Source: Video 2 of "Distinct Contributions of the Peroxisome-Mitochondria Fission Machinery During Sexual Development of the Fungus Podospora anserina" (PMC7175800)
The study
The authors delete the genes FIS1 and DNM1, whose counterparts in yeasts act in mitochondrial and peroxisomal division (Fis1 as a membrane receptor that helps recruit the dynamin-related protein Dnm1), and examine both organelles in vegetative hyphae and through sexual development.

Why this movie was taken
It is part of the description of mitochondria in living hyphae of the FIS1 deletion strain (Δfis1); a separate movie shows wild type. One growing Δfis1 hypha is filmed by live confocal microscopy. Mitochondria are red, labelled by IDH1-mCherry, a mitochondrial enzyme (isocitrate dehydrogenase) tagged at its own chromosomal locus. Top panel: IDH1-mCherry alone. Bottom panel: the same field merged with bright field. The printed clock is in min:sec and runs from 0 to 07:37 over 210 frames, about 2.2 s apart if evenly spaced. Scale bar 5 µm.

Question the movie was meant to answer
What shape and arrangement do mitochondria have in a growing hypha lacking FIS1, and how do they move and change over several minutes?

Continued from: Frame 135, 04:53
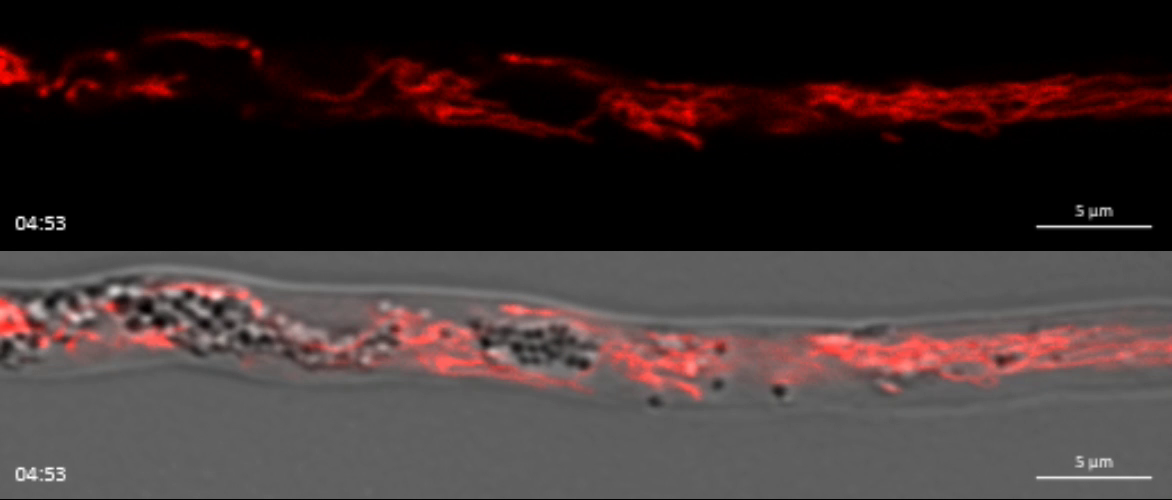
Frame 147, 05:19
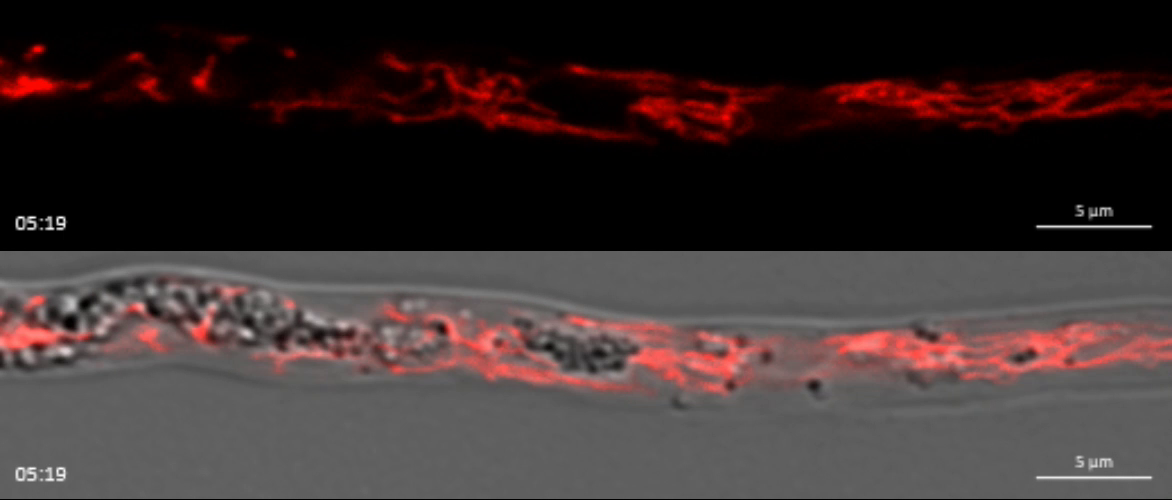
The Δfis1 hypha carries its rear mitochondria forward faster than those ahead, so the network closes up toward the front. The granule cluster and former curl advance nearly 2 µm in 26 s, a little over 4 µm/min, while the rear edge of the forward bundle and a granule within it move only about 1 µm. This shortens the dim bridge between them.

Granules from the rear cluster press into the cage junction and spread its tubules. The S-shaped strand fades after 05:02, and from 05:11 another tubule lengthens into view along the lower side, so the rear link may be rerouted or newly in focus. The rising branch of the fork beneath the cluster is no longer distinct at 05:19, too late to judge.

The rear upper tubule separates from its hooked front end by 05:02. Division is possible, but both parts then dim, which suggests defocus. Behind it, spotty pieces change outline within seconds around a granule-free pocket, possibly a vacuole or nucleus, favouring bent tubules seen in section over stable fragments.

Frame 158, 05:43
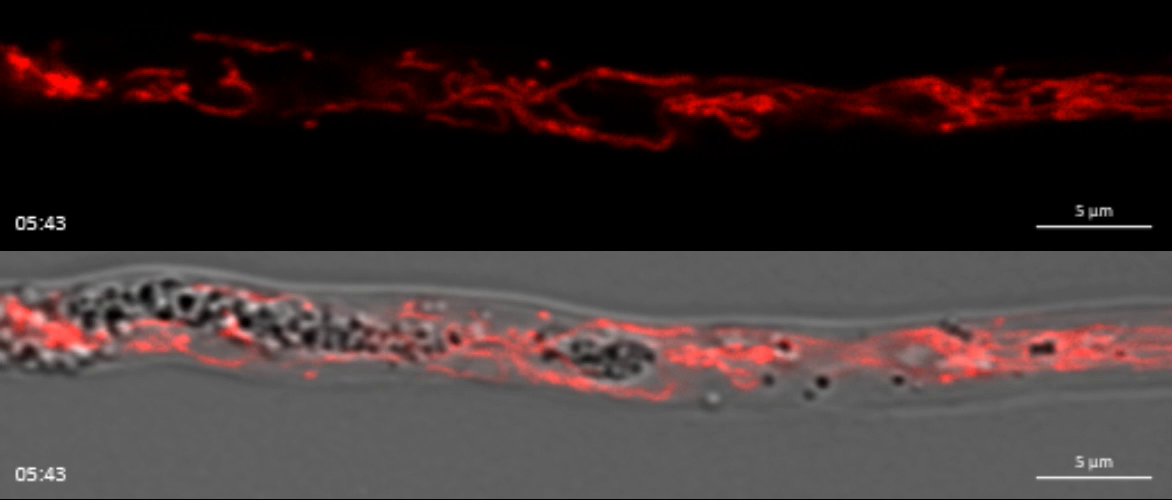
The Δfis1 hypha moves its front mitochondria faster than those behind, and tubules that looked fragmented or lost show up again as longer strands. In 24 s the granule cluster advances about 0.8 µm and the former curl 1.5 µm, while the rear edge of the dense forward bundle moves about 2.5 µm, mostly after 05:35. A granule within that bundle gains only about 0.8 µm and a lower-wall granule barely moves, so the mitochondria slide past other organelles, which favours motor pulling over flow alone. The dim bridge behind the bundle stretches into thin strands.

At the rear, a wavy link joins the dense clump to the next piece around 05:28-05:35, and by 05:43 a curved tubule runs from those pieces toward the hook ahead. The rear upper tubule also lengthens into view along the wall. These changes favour bent tubules crossing the focal plane over stable fragments, although fusion could contribute.

Beneath the cluster, the lower strand curves up to the former curl again, so the fork's rising branch was probably just defocused. The forward bundle parts around a pale round body, perhaps a vacuole or a nucleus. A small dot below the rear lower tubule persists from 05:28 and travels about 1 µm, a possible detached piece or a tubule end seen in section.

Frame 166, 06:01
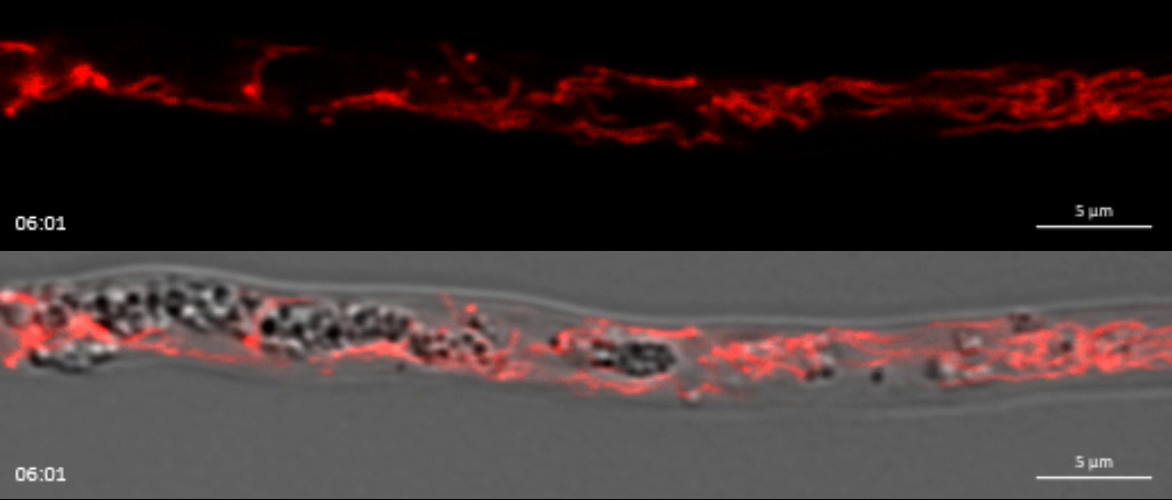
The Δfis1 hypha stalls only in its middle stretch while its front mitochondria keep running forward. The granule cluster advances up to 1 µm, most of it by 05:54, then slows sharply. A brief surge at about 05:48-05:52 bunches the former curl, and then the smooth strands from the cage to the forward bundle turn wavy together, as expected if pulling there eases. Ahead, the rear clump of the forward bundle travels nearly 3 µm in 18 s, close to 10 µm/min, and packs against a slower clump that moves about 1 µm, leaving thin tubules stretched out behind it. Neighbouring stretches are therefore slack and taut at once, which fits local motor pulling better than a hypha-wide drop in flow.

The lower strand rises unbroken to the former curl until 05:54, but its end looks separate by 05:59. Recoil, defocus or division could each explain this, and seven seconds cannot decide.

Elsewhere continuity gains support. The rear clump opens into branches, and the spotty pieces ahead of it resolve into a long tubule that stays joined to it. The small dot now sits at the tip of the rear lower tubule, so it was probably a tubule end rather than a detached piece.

The hook extends up to the upper wall where the rear granule mass parts in two, so mitochondria thread between groups of what are probably lipid droplets.

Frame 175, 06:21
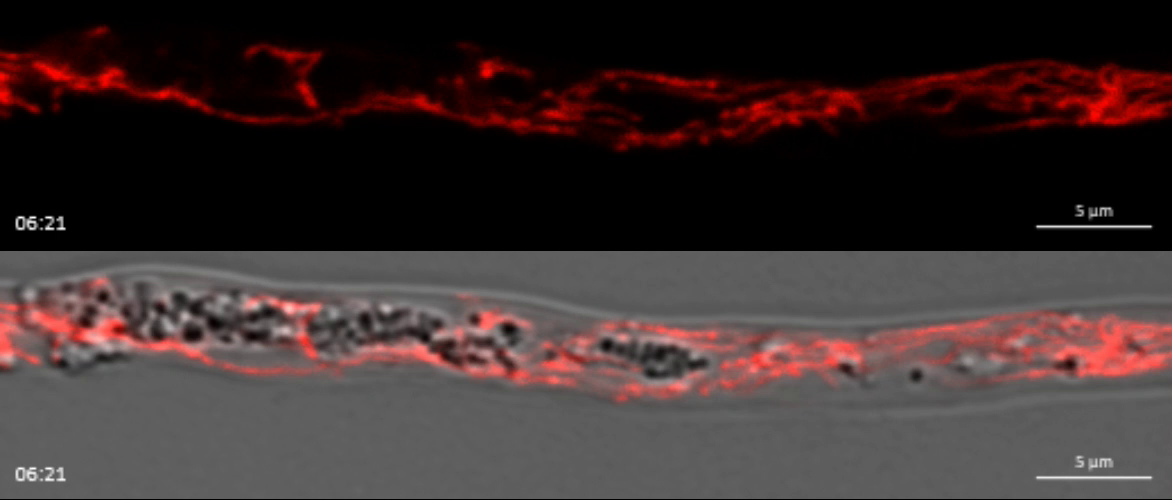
The stalled middle stretch of the Δfis1 hypha speeds up again, and its slack mitochondria draw straight without breaking up. The granule cluster moves slowly until about 06:08, then advances nearly 1 µm in 13 s, near 4 µm/min. Strands around it smooth out over the same seconds, so tension has probably returned. Mitochondria ahead of it did not share the stall and kept moving at about 6 µm/min. The lower strand again runs unbroken up to the forward bundle by about 06:14, so its apparent separation at 05:59 was not lasting division.

The hook moves faster, about 2.5 µm in 20 s, still threading between the two rear granule masses. It stretches across the hypha until its foot reaches the lower tubule. That tubule, now one long strand from the rear clump, closes the gap to the strand ahead by 06:21; end-to-end fusion or overlap could explain this.

At the rear, a short branch meets an incoming tubule at 06:14-06:16, but a gap shows again by 06:21. Such a brief contact could be touching without fusion, or fusion followed by division; defocus also remains possible.

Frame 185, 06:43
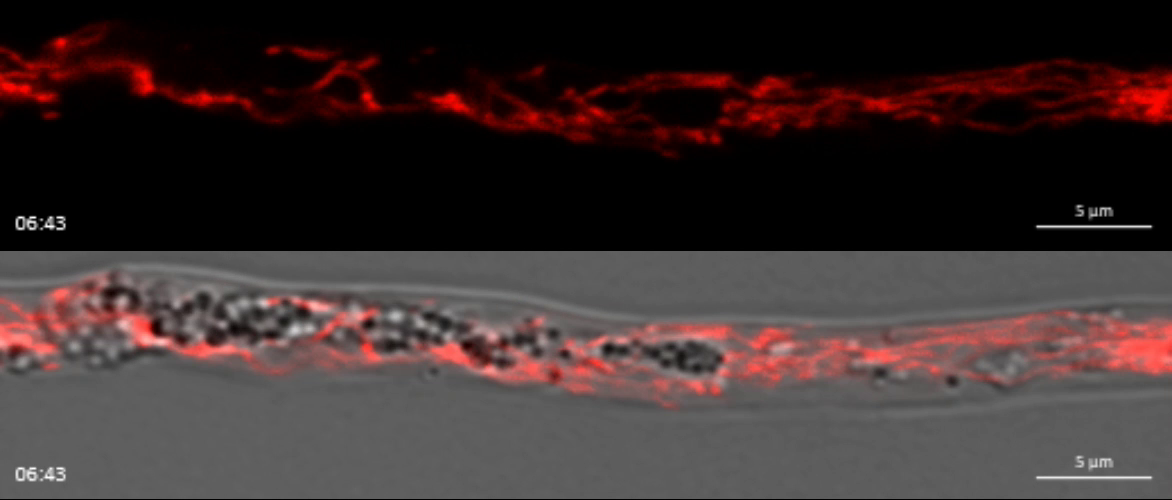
The Δfis1 hypha moves its rear mitochondria forward faster than the region around the forward granule cluster, so the network compresses behind it. The rear clump advances a little under 2 µm and the hook's stalk just over 2 µm in 22 s, but the cluster barely moves until about 06:32, then gains only 0.6 µm. A granule further ahead travels 1.5 µm, so the cluster is probably held locally while cytoplasm passes it. Around it, the tubules open into a clear ring by 06:36, as if wrapped around this packed mass of probable lipid droplets. The long lower tubule behind the hook shortens, thickens and bends, as expected if tension eases.

The hook's upper bar gains only about 1 µm and falls behind its stalk. The stalk parts into two legs by 06:36, one reaching back to the lower tubule and one forward; unbundling or a sliding branch could do this. The lower tubule's link to the strand ahead opens by 06:25, looks continuous at 06:36-06:38 and gaps again by 06:43. That weakens my suggestion of end-to-end fusion at 06:21: overlap, brief contact or focus fits better. At the rear, a tubule arches over an incoming granule group, bridging the earlier gap.

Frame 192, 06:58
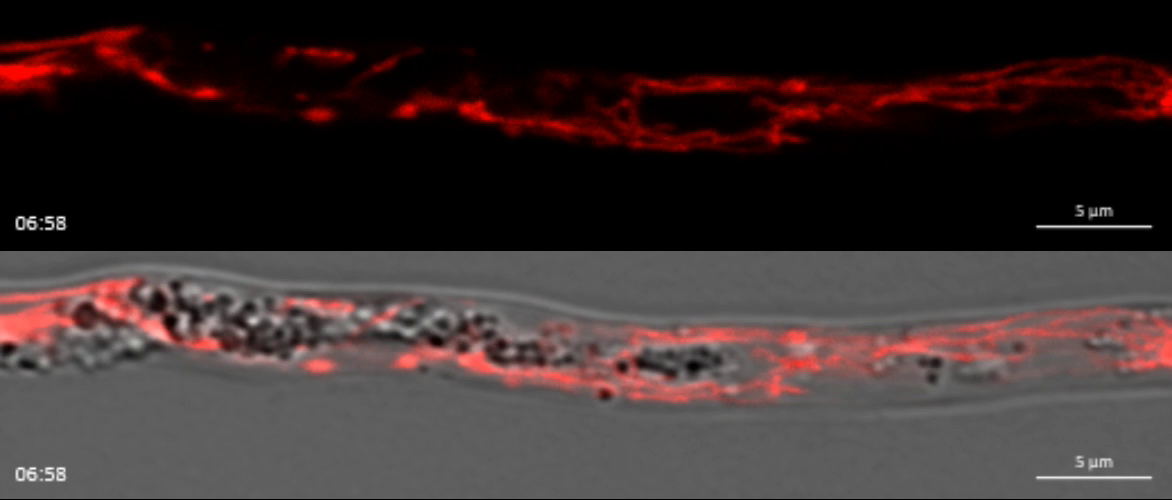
The Δfis1 hypha speeds up transport in its forward part, drawing its front mitochondria past a granule cluster that lags. Granules behind and ahead of the cluster advance about 1.5-2.5 µm in 15 s (6-9 µm/min), but the cluster gains only about 0.5 µm. The front of the ring around it moves at least 2 µm forward while its rear edge stays put, opening an elongated space beyond the granules. That fits tubules pulled independently of the cluster, along tracks or by flow.

At the rear, the clump's upper tubule straightens along the wall, suggesting renewed tension. The lower tubule looks beaded by 06:51-06:54. Its rear part is smooth again by 06:56, favouring transient constriction, undulation or focus over stable fission there, but further forward the link fades to isolated bright pieces by 06:58. In Aspergillus nidulans lacking the Fis1 or Dnm1 counterpart, mitochondria also constrict transiently (PMC9410301), so beading need not mean division.

The hook's upper bar appears separate from its stalk from 06:45 and lags as the stalk moves ahead. Division is possible, but so is an out-of-focus connection, since the stalk's lower leg also fades.

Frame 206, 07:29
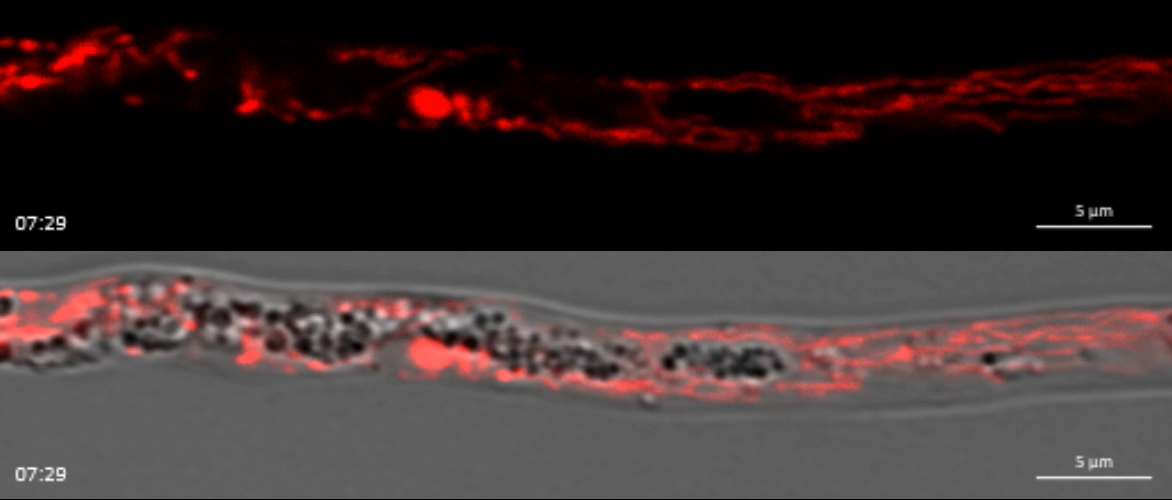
The Δfis1 hypha now shows its clearest mitochondrial shape change: a stretch of the lower tubule swells into a matrix-filled sphere. At the site of a small bright piece, an oval about 1.2 µm wide appears within about 2 s, by 07:00. It is a teardrop tied to a thin rear strand at 07:02, a ball about 1.6 µm wide by 07:11, and then an oval. IDH1-mCherry around it rises by more than half while falling slightly in the tubules nearby, so matrix probably gathers there rather than only taking up water, although a thick sphere also stays better in focus. Large spherical mitochondria are known in P. anserina lacking FIS1 or DNM1 (PMC12427119).

From 07:13 the rear strand ends 1-3 µm short of the sphere. This gap lasts longer than most here, so division is possible, but an unseen neck is too. Small beads appear just ahead. The strand is smooth at 07:13-07:18, then beaded by 07:24 and patchy by 07:29; the rear clump turns lumpy too, while tubules further forward stay long. In Aspergillus nidulans without this division machinery, mitochondria still constrict, far more often under oxidative stress (PMC9410301). Oxidants made by the laser could be a trigger here, but ionic imbalance remains possible.

The lower tubule's free end still advances about 2.5-3 µm in 31 s, while several forward tubules slow and turn wavy after 07:18, so lost tension may contribute.

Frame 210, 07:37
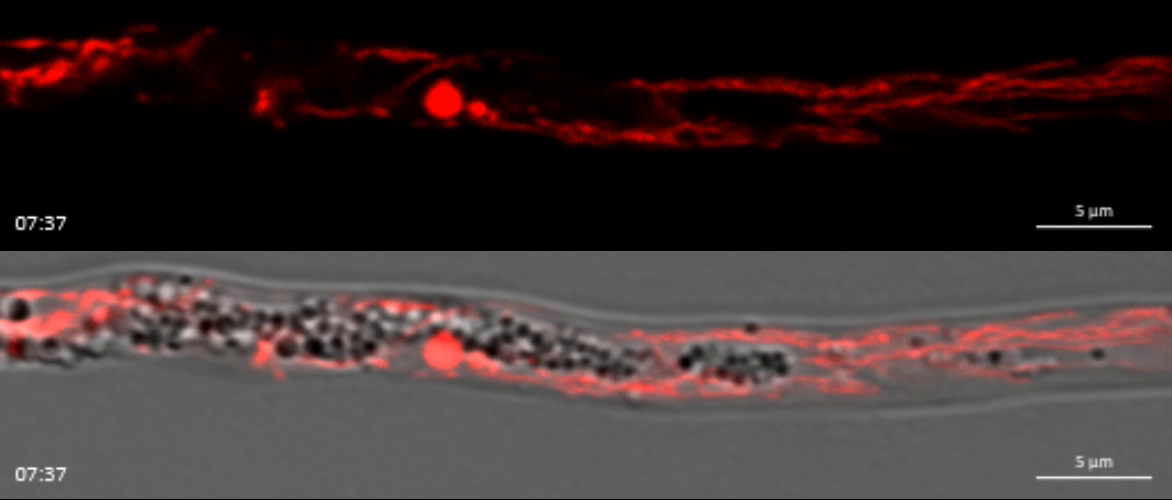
Most of the Δfis1 hypha's beaded mitochondria smooth out within seconds, while the swollen sphere persists. Until about 07:33 movement is uneven: the lower tubule's free end gains only about 0.2 µm while a strand above it moves about 0.6 µm, and then that free end picks up speed again. Over the last 4 s, the patchy strand behind the sphere becomes a mostly smooth tubule, and the lumpy rear clump resolves into strands. Such quick recovery favours constriction of connected tubules over true fragmentation. In the study's separate Δdnm1 movie, whole tubules likewise bead and smooth within seconds, so reversible beading does not require Dnm1. Returning tension may help here, and focus may contribute.

The sphere moves forward about 0.5 µm and rounds up from an oval, as expected if internal pressure or membrane tension dominates its shape. The beads ahead consolidate into one small ball, by merging or by matrix flowing between them; it still tapers into the forward tubule, and its connection to the sphere is unclear. The gap behind the sphere is still open, so a lasting break there is possible but not shown.

The movie ends with mostly long, mobile tubules and no proven fission, consistent with reduced division but not proof of it without wild type.

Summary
A hypha grows at its tip, and its mitochondria must follow the advancing cytoplasm. Without Fis1, division should fall and tubules lengthen. From 0 to about 00:32 this Δfis1 hypha extended at roughly 4-5 µm/min, led by a dark apical body that is probably the Spitzenkörper, and a dense bundle of long mitochondria kept pace just behind a mitochondria-poor apex. After the tip left the field, the fixed view sampled older cytoplasm. Dark granules advanced into view there at about 3 µm/min, and tubules thinned out or wrapped around them. They are probably lipid droplets, which in this fungus collect from about 40 µm behind the tip (PMC12427119).

Transport stayed mostly forward but uneven. It slowed along the whole visible hypha at 01:32-02:02, when tubules went wavy, and they straightened as movement resumed. A later stall near 05:54-06:08 was local: mitochondria ahead kept moving at 6 µm/min or more. Links that looked cut at 01:27, 04:05 and 05:59 became visible again. From 07:00 part of a tubule swelled into a persistent sphere, while neighbouring tubules became beaded and largely smoothed out by 07:37.

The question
The movie answers partly. It clearly shows Δfis1 mitochondria as long, thin, mostly axial tubules, bundled near the tip (0000) and later parted into strands, clumps and rings around granules (01:27, 04:05, 06:01). They travel forward, usually at 3-5 µm/min with local runs of 7-10 µm/min, and they bend, bunch and stretch within seconds. Long tubules still dominate at 07:37, alongside one swollen sphere.

How connected they are is less clear: crossings can mimic junctions, and defocus can mimic breaks. I saw no proven fission or fusion; the best candidate break, behind the sphere, stays open from 07:13 to the end. In the study's separate wild-type movie, continuous pieces 10-25 µm behind the front look about half as long and no sphere forms in about 5 min. That supports an effect of losing Fis1, but it is one hypha each, and the apical bundle itself is normal.

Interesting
1. A tubule swells into a sphere about 1.6 µm wide (07:00-07:37) as its neighbours bead reversibly. Similar spheres and beading appear in the Δdnm1 movie, and large spherical mitochondria are known in both mutants (PMC12427119). In Aspergillus nidulans such mutants still constrict, far more under oxidative stress (PMC9410301). The swelling is clear; its trigger is not, and laser stress is possible. Compare wild type, Δfis1 and Δdnm1 across laser doses, with membrane-potential, calcium and outer-membrane markers.

2. Tubules slacken as transport slows and tighten as it recovers, clearest around 01:34-02:31. At 05:54-06:01 one stretch went slack while the mitochondria ahead ran on. I am fairly confident of the association, less so that motor tension explains it. Depolymerise microtubules or actin separately, alter flow osmotically, and track mitochondria beside inert cytoplasmic particles.

3. Tubules form rings around granule masses, and at 06:43-06:58 the front of one ring ran ahead while its granules lagged. Packed lipid droplets may displace mitochondria, or tethers may hold the two differently. The arrangement is clear; droplet identity rests on dye work in other hyphae. Use a neutral-lipid dye, a vacuole dye and a contact-site reporter with fast three-dimensional imaging.

